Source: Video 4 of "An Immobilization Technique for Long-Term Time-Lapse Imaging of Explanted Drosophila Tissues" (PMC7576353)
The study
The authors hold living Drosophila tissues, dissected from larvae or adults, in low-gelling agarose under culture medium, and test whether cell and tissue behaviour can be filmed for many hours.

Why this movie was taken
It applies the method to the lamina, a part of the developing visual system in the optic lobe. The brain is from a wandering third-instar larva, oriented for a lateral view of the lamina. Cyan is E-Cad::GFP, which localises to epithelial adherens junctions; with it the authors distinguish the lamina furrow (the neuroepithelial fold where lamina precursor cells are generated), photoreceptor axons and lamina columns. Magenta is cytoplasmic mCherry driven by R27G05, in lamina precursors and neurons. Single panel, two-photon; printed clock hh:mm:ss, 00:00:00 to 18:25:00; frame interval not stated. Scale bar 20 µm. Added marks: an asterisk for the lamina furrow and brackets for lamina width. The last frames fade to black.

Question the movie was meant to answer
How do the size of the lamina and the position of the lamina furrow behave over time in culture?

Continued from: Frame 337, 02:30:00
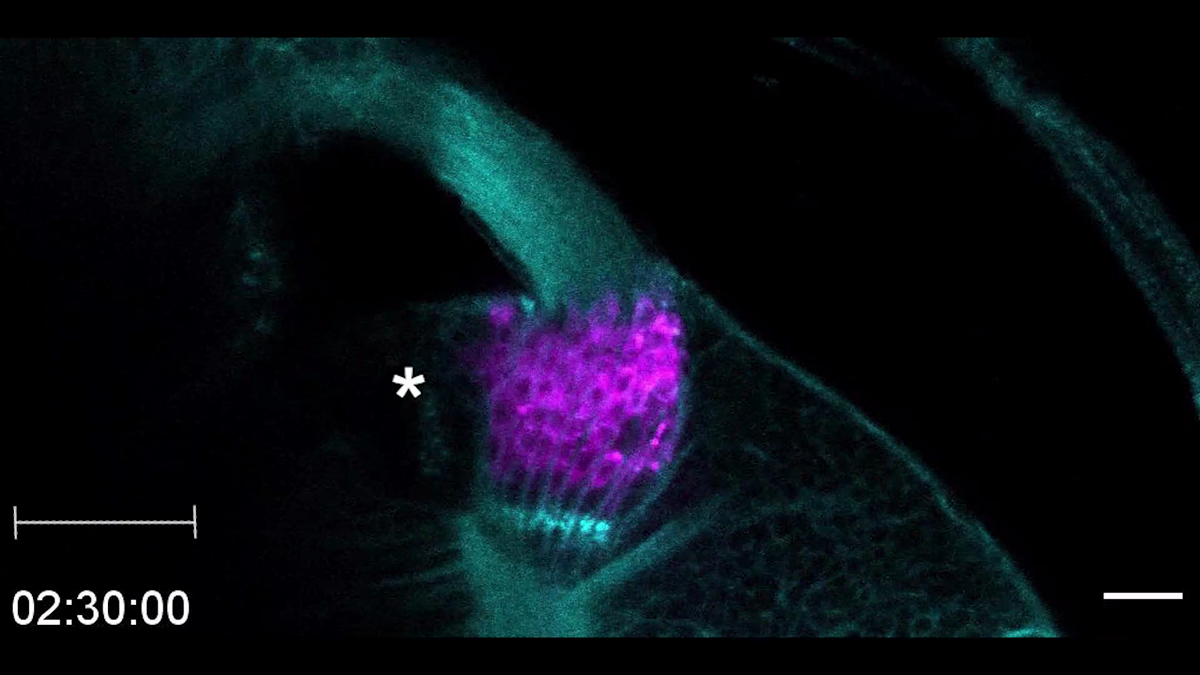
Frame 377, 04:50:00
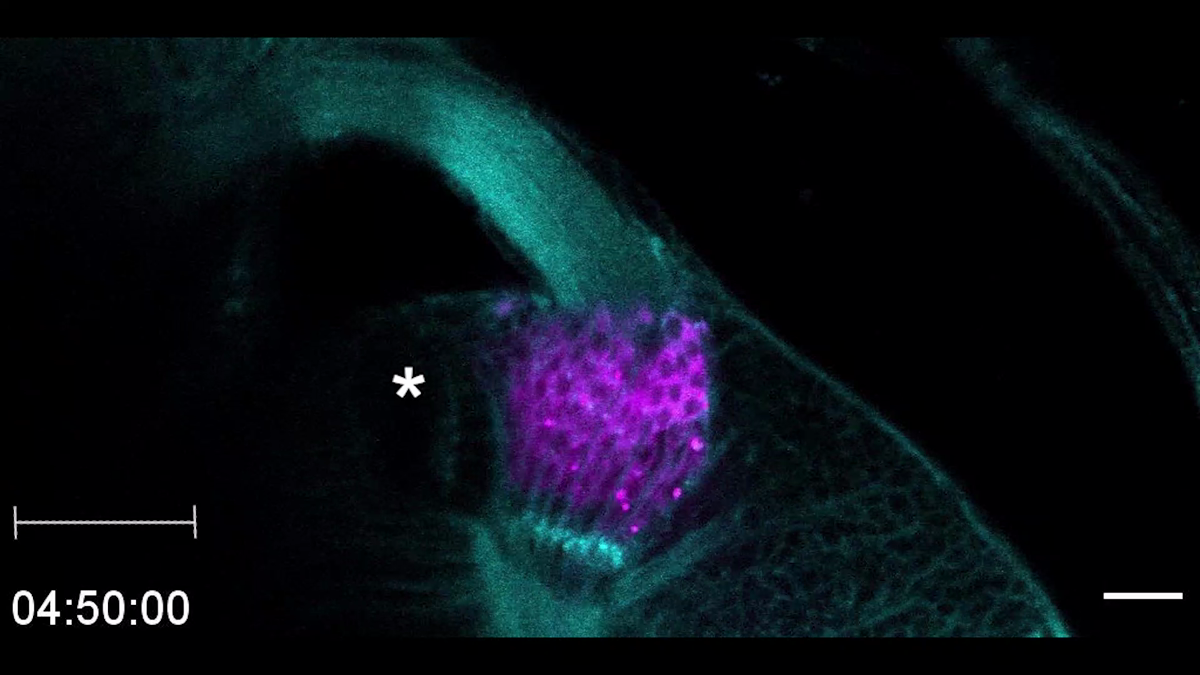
The lamina keeps shifting away from the furrow side without clearly gaining columns. Its R27G05-labelled population moves about 6 µm, yet still spans about 51 µm at mid-depth, the terminal row stays near 28 µm, and about six fascicles still reach it. At the intact-animal rate, nearly five hours should supply two or more ommatidial rows, so assembly is probably slow or stalled, unless compaction or older columns leaving the plane hide it. The furrow's faint E-Cad::GFP shifts the same way by about 5 µm and the terminal row tilts further, to nearly 20°, favouring tissue displacement over furrow-driven growth.

R27G05 mCherry dims by about a fifth in the oldest third of the lamina, where it had been strongest, and hardly changes near the furrow. The starting age gradient therefore fades, through a changing plane, bleaching of the brightest cells or lower driver output.

In the oldest columns, the unlabelled pocket narrows to dark slits as mCherry strands along the fascicles become clearer. Compact mCherry spots come and go there, ending as several rounded bodies about 2 µm across toward the terminals. Their size and turnover are compatible with fragments of dying cells, and surplus precursors normally die just above the most proximal cell row (PMC9507125), though bright processes remain possible without a death marker. Most neighbours keep dark, probable nuclei and ordered outlines, so any death is local.

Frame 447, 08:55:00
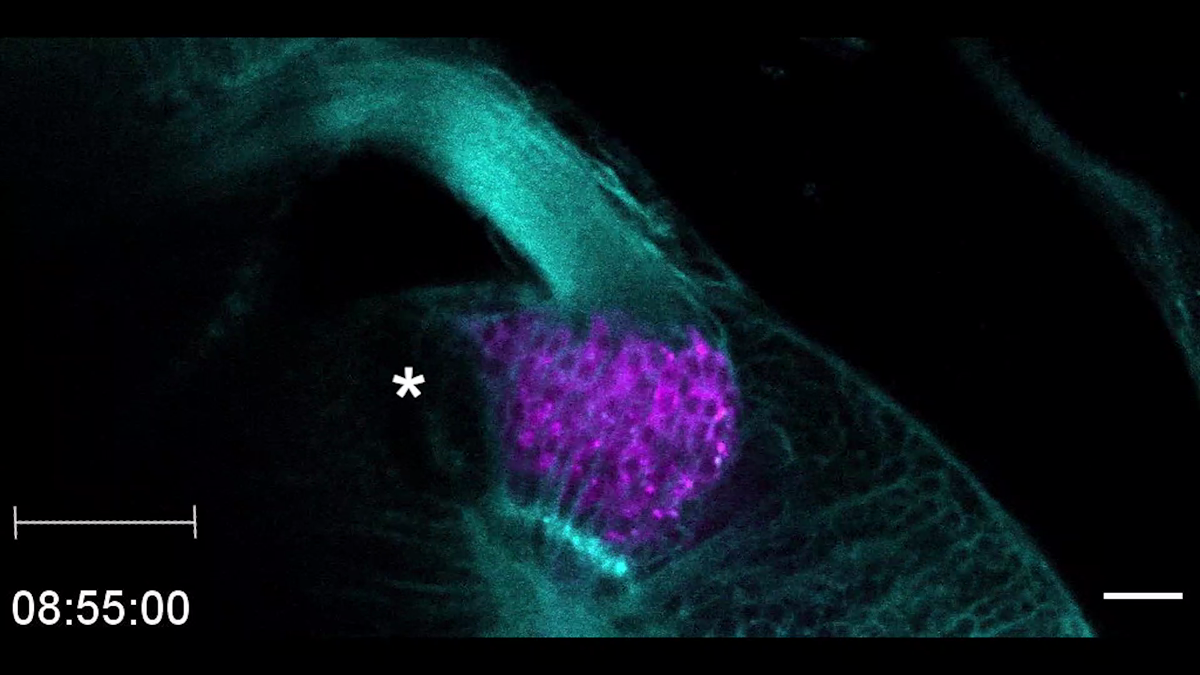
The lamina now widens in the way expected if column assembly continues. R27G05-labelled tissue grows from about 52 to 60 µm at mid-depth, and the row of probable R1–R6 terminals lengthens from about 28 to 40 µm, mainly by dim terminals on the furrow side. About eight or nine fascicles now reach the row, up from about six, still some 5 µm apart, so the gain looks like added bundles more than stretching. The older edge advances gradually throughout; the furrow-side edge spreads mostly after about seven hours, when faint cells there become clearly mCherry-labelled. These are probably young precursors switching on the driver.

The furrow's dim E-Cad::GFP tilts with the terminal row, its upper part moving back about 4 µm while its base stays put. Four hours should supply about two column rows, so my suggestion of stalled assembly now looks too pessimistic. However, the surface of the neighbouring probable lobula plug also moves outward by about 7 µm, so swelling or tilt may contribute by bringing bundles into the plane.

E-Cad::GFP brightens again in the stalk, making irreversible bleaching a poor sole explanation for its earlier dimming. Compact mCherry bodies persist along the older edge, but most neighbours keep intact outlines, so any death remains local.

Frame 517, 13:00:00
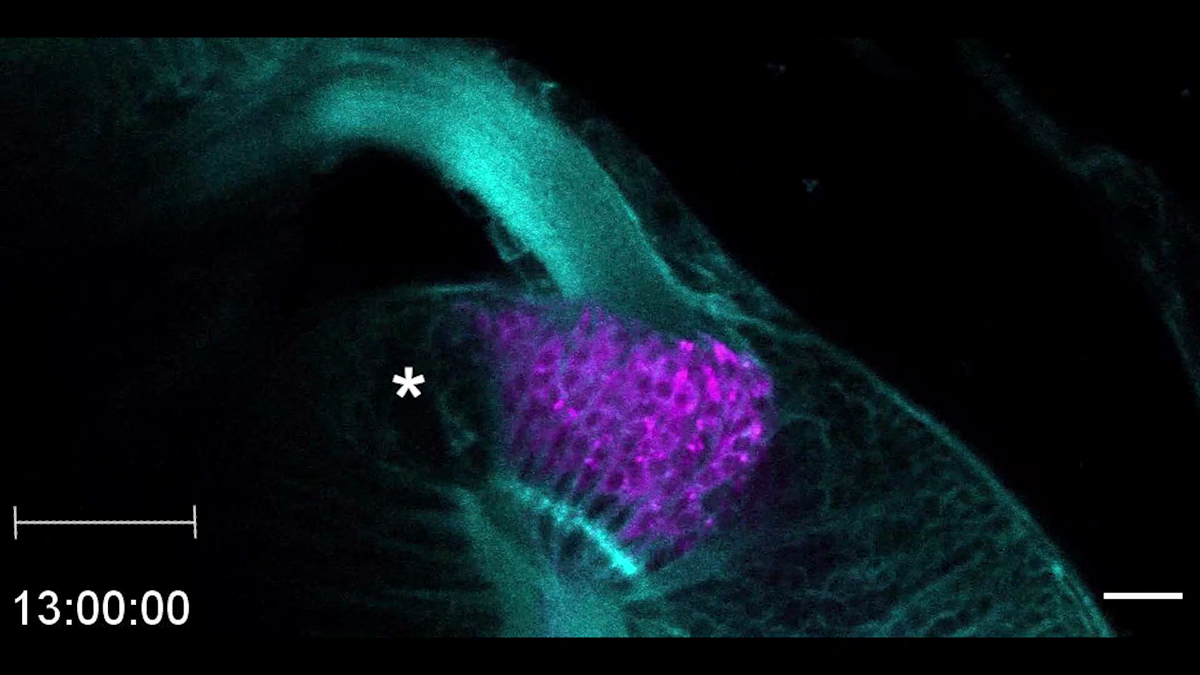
The lamina keeps widening, and column assembly remains the likelier cause. R27G05-labelled tissue grows from about 60 to 69 µm at mid-depth, and the row of probable R1–R6 terminals from about 40 to 45 µm, extending toward the furrow. About nine fascicles now reach it at a spacing still a little over 5 µm. That is at most one more than four hours ago, fewer than the two rows expected in an intact animal.

The furrow-side edge barely moves while the older edge travels steadily outward by about 9 µm, as if new columns inserted near the source push older ones away. The surface of the probable lobula plug moves out by about 5 µm, so swelling or tilt probably still contributes. The furrow stays beside its asterisk, but its E-Cad::GFP brightens to well over its earlier level and sharpens into a clear line, either because the fold now lies better in the plane or because its junctions gain E-Cad.

Young columns become better organised: E-Cad::GFP fascicles near the furrow now run between rows of cells to distinct terminals. R27G05 mCherry brightens in scattered cells of the oldest columns beneath the stalk, although the average there does not rise. Compact bodies persist there, but most cells keep dark probable nuclei, arguing against widespread death.

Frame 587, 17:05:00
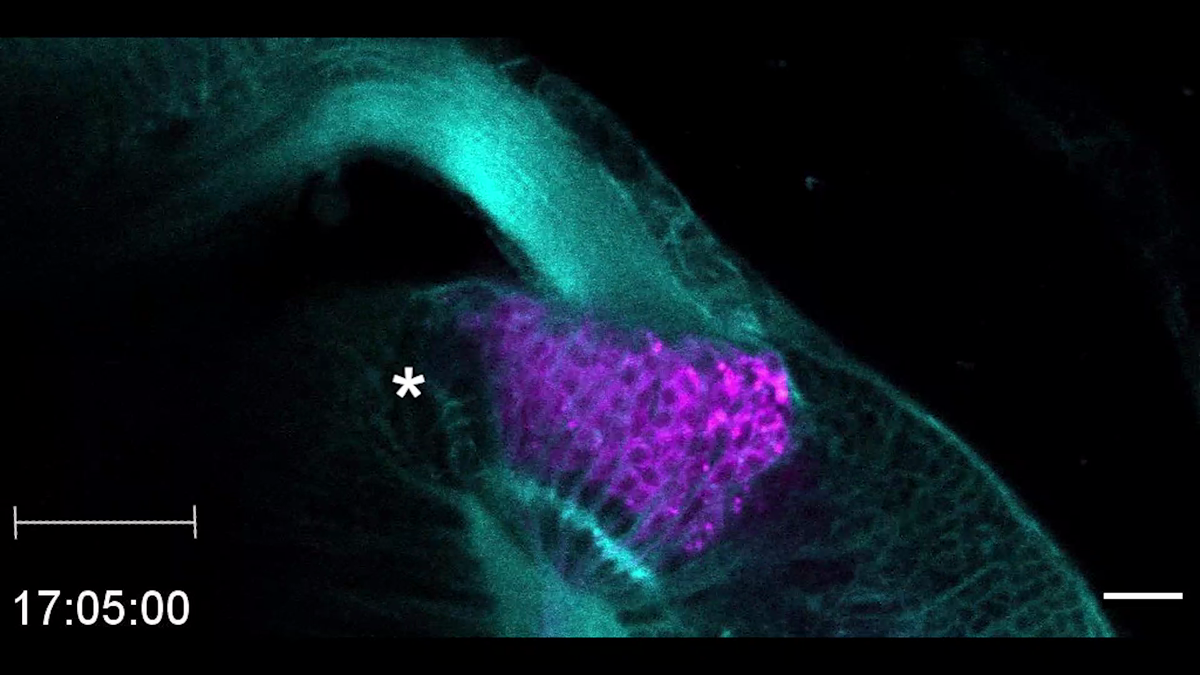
The lamina keeps widening, but more slowly, which fits continued but slower column assembly. R27G05-labelled tissue grows from about 69 to 75 µm at mid-depth, and the row of probable R1–R6 terminals lengthens by a few micrometres, compared with a starting bracket of about 46 µm. About nine fascicles still reach the row, now nearly 6 µm apart, so part of this recent gain comes from wider columns. The older edge again provides most of the movement, about 5 µm outward, while the furrow and the adjacent labelled edge stay nearly in place. The surface of the probable lobula plug now moves only about 1 µm, so swelling of the whole explant explains little of it. The slowdown could reflect fewer arriving axons, fewer precursors or a changing plane.

The furrow's E-Cad::GFP stays bright and crisp. After about 15 hours, R27G05 mCherry strengthens in the oldest columns, outlining many rounded cells with dark probable nuclei, while cells near the furrow stay dimmer. This partly restores the contrast of the first hours, so reporter accumulating in maturing neurons is possible but a returning plane could also produce it. Much of this brightness lies in intact-looking cell bodies, so I would no longer read bright spots there as death without a death marker.

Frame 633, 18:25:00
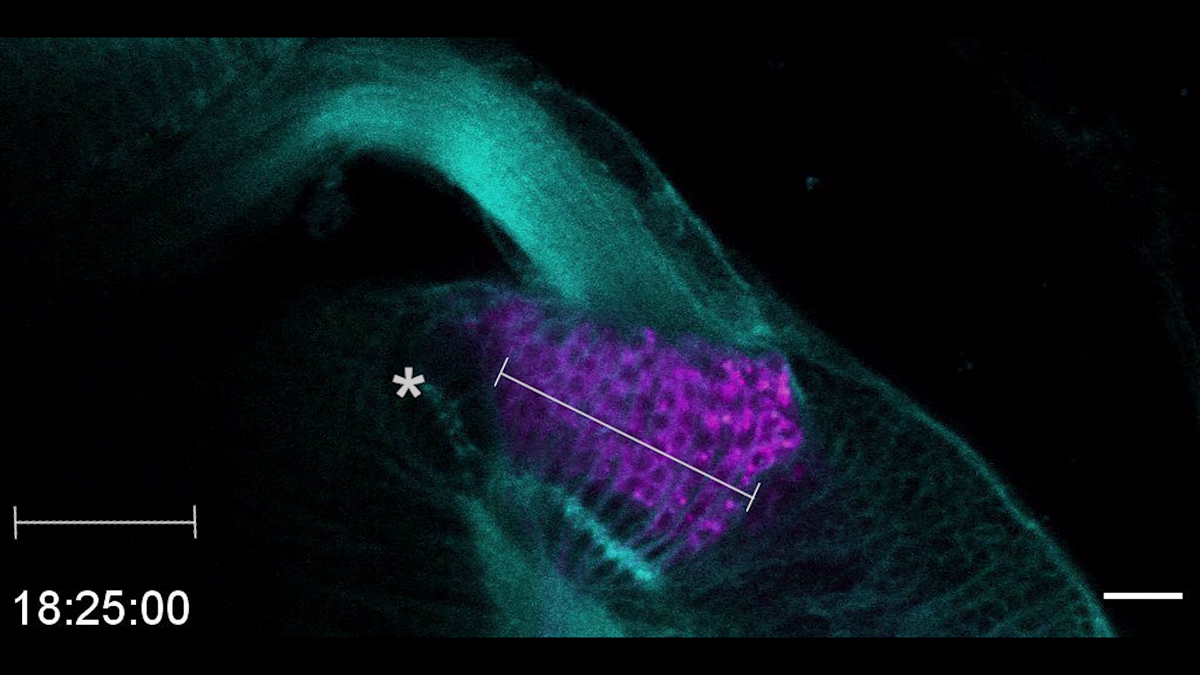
The lamina ends the recording clearly wider, and most simply because it kept adding columns in culture. The final bracket spans about 72 µm against about 46 µm at the start, a gain averaging about 1.4 µm per hour. About nine or ten axon fascicles now reach the terminal row where about six did at first, and their spacing has widened only from about 5 to just under 6 µm. Most of the lengthening of the row therefore comes from added bundles. Three or four new rows in 18 hours is roughly one every five hours, slower than the two hours or less reported for ommatidial rows in intact discs (PMC5042436), so growth continued but probably below its normal rate.

In these last 80 minutes the older edge moves outward only about 2 µm, while the furrow's E-Cad::GFP stays beside the asterisk. My opening expectation of a displaced or consumed furrow is therefore not supported: after its early drift, older columns moved away from a nearly stationary source.

E-Cad-marked fascicles remain ordered between rows of cells with dark probable nuclei, and R27G05 mCherry stays strongest in the oldest columns, so the tissue looks healthy. Without tracked divisions, cell enlargement or bundles tilting into the plane may still contribute. The final dimming is the movie's fade.

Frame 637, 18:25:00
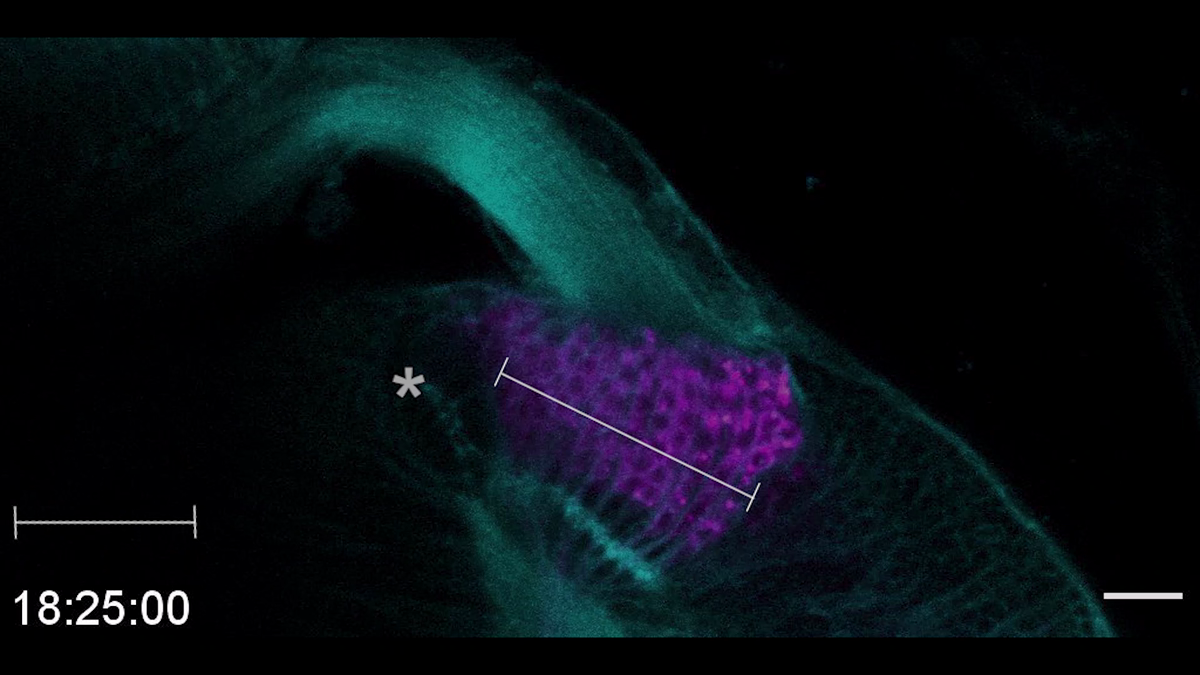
The lamina does not develop further here: the clock stays at 18:25:00, no cell or fascicle moves, and E-Cad::GFP and R27G05 mCherry dim together with the authors' overlaid marks. This is the movie's fade, so it says nothing about junction loss, reporter loss or cell death.

The held moment leaves the final comparison intact: about 72 µm of lamina against about 46 µm at the start, beside a furrow still near its asterisk. My average of 1.4 µm per hour hides uneven growth, because width hardly changed for about five hours and then rose by nearly 2 µm per hour before slowing. The early lag may reflect recovery from dissection or settling of the tissue. Later widening away from a nearly stationary furrow, with three or four more axon fascicles at little-changed spacing, fits continued column addition. Proof would require tracking precursors from the furrow into columns and following the same bundles through the full depth of the lamina.

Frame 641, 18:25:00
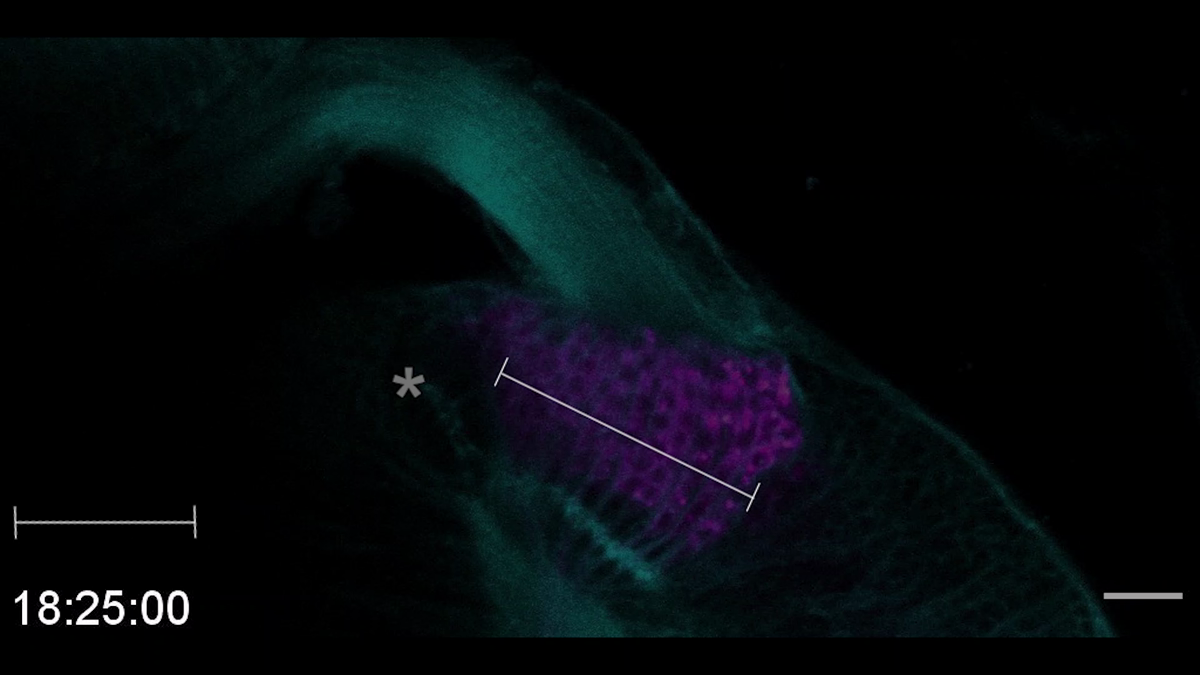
The lamina does not develop further: the clock stays at 18:25:00, every cell, fascicle and probable R1–R6 terminal keeps its place, and E-Cad::GFP and R27G05 mCherry dim together as the movie's fade continues. The dimming therefore does not report loss of junctions, reporter or cells.

The closing comparison still stands at about 1.6 times the starting width, with the furrow beside its asterisk. Sustained column addition from a nearly stationary precursor source remains the simplest reading, with some tissue deformation. It would imply that axon-derived signals kept recruiting precursors in the explant, but neither Hedgehog nor EGF activity was imaged. My earlier statement that the tissue looks healthy rests only on its ordered architecture and intact cell outlines; confirming it would need markers of division, differentiation and death.

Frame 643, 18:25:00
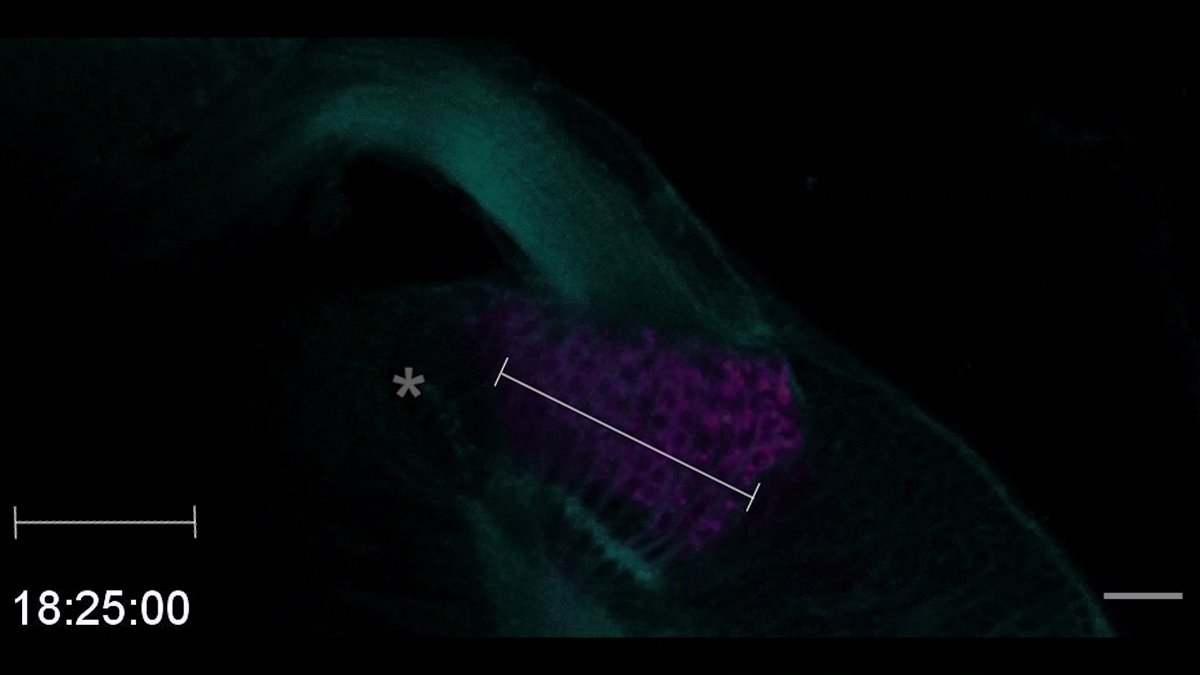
The lamina does not develop further: the clock stays at 18:25:00, every cell, fascicle and probable R1–R6 terminal keeps its place, and E-Cad::GFP and R27G05 mCherry dim together as the movie fades. No junction loss, reporter loss or cell death can be inferred from this.

The older columns stay visible longest in the mCherry only because they were already the brightest, so the fade does not strengthen the age gradient seen earlier. The closing answer is unchanged: the lamina is about 26 µm wider than at the start, with the furrow still beside its asterisk. Precursors probably kept leaving a nearly stationary furrow and joining columns, while tissue deformation contributed some of the width. Because the widths come from one optical plane, they do not show whether the whole lamina gained volume or cells.

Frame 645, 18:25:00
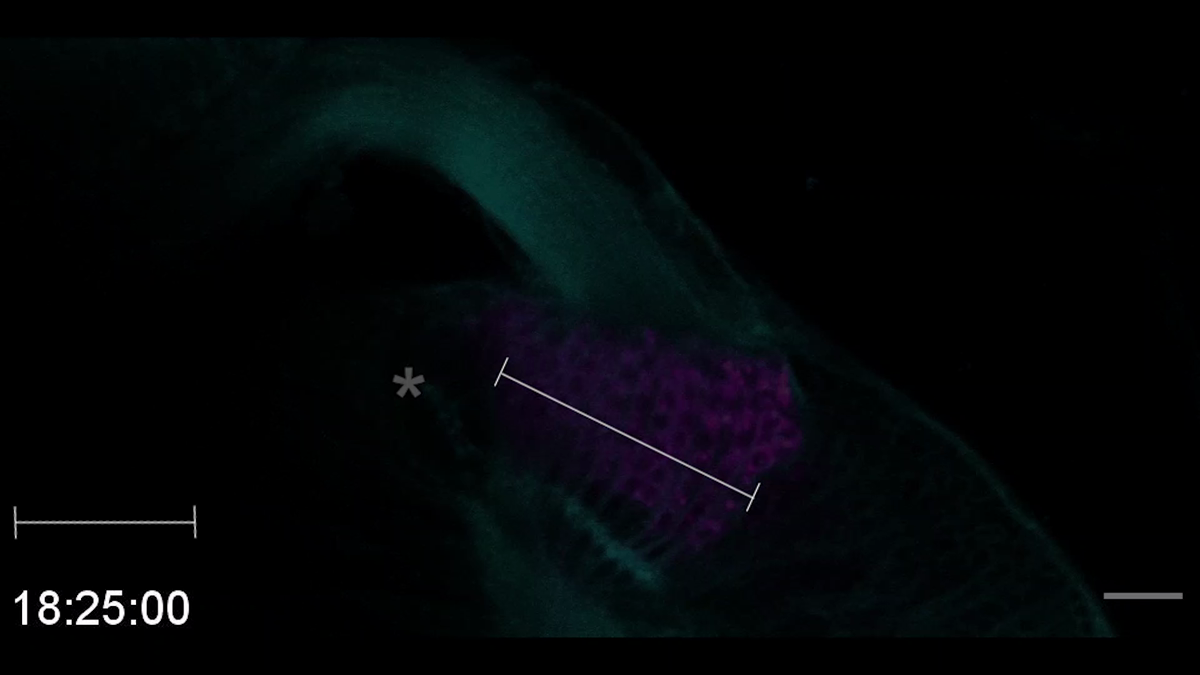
The lamina does not develop further. The clock stays at 18:25:00, every R27G05-labelled cell, axon fascicle and probable R1–R6 terminal keeps its place, and E-Cad::GFP and mCherry dim together as the movie fades, so no loss of junctions, reporter or cells can be inferred.

The faint E-Cad::GFP of the furrow still lies beside the asterisk, with the lamina about 72 µm wide against about 46 µm at the start. If precursors did leave the fold for 18 hours, a furrow that stays put would need replacement of the cells it gives up. In intact brains, the outer neuroepithelium expands by division and feeds the furrow, and this supply probably continued in the explant. The movie does not resolve those divisions, and tissue deformation could still account for part of the width.

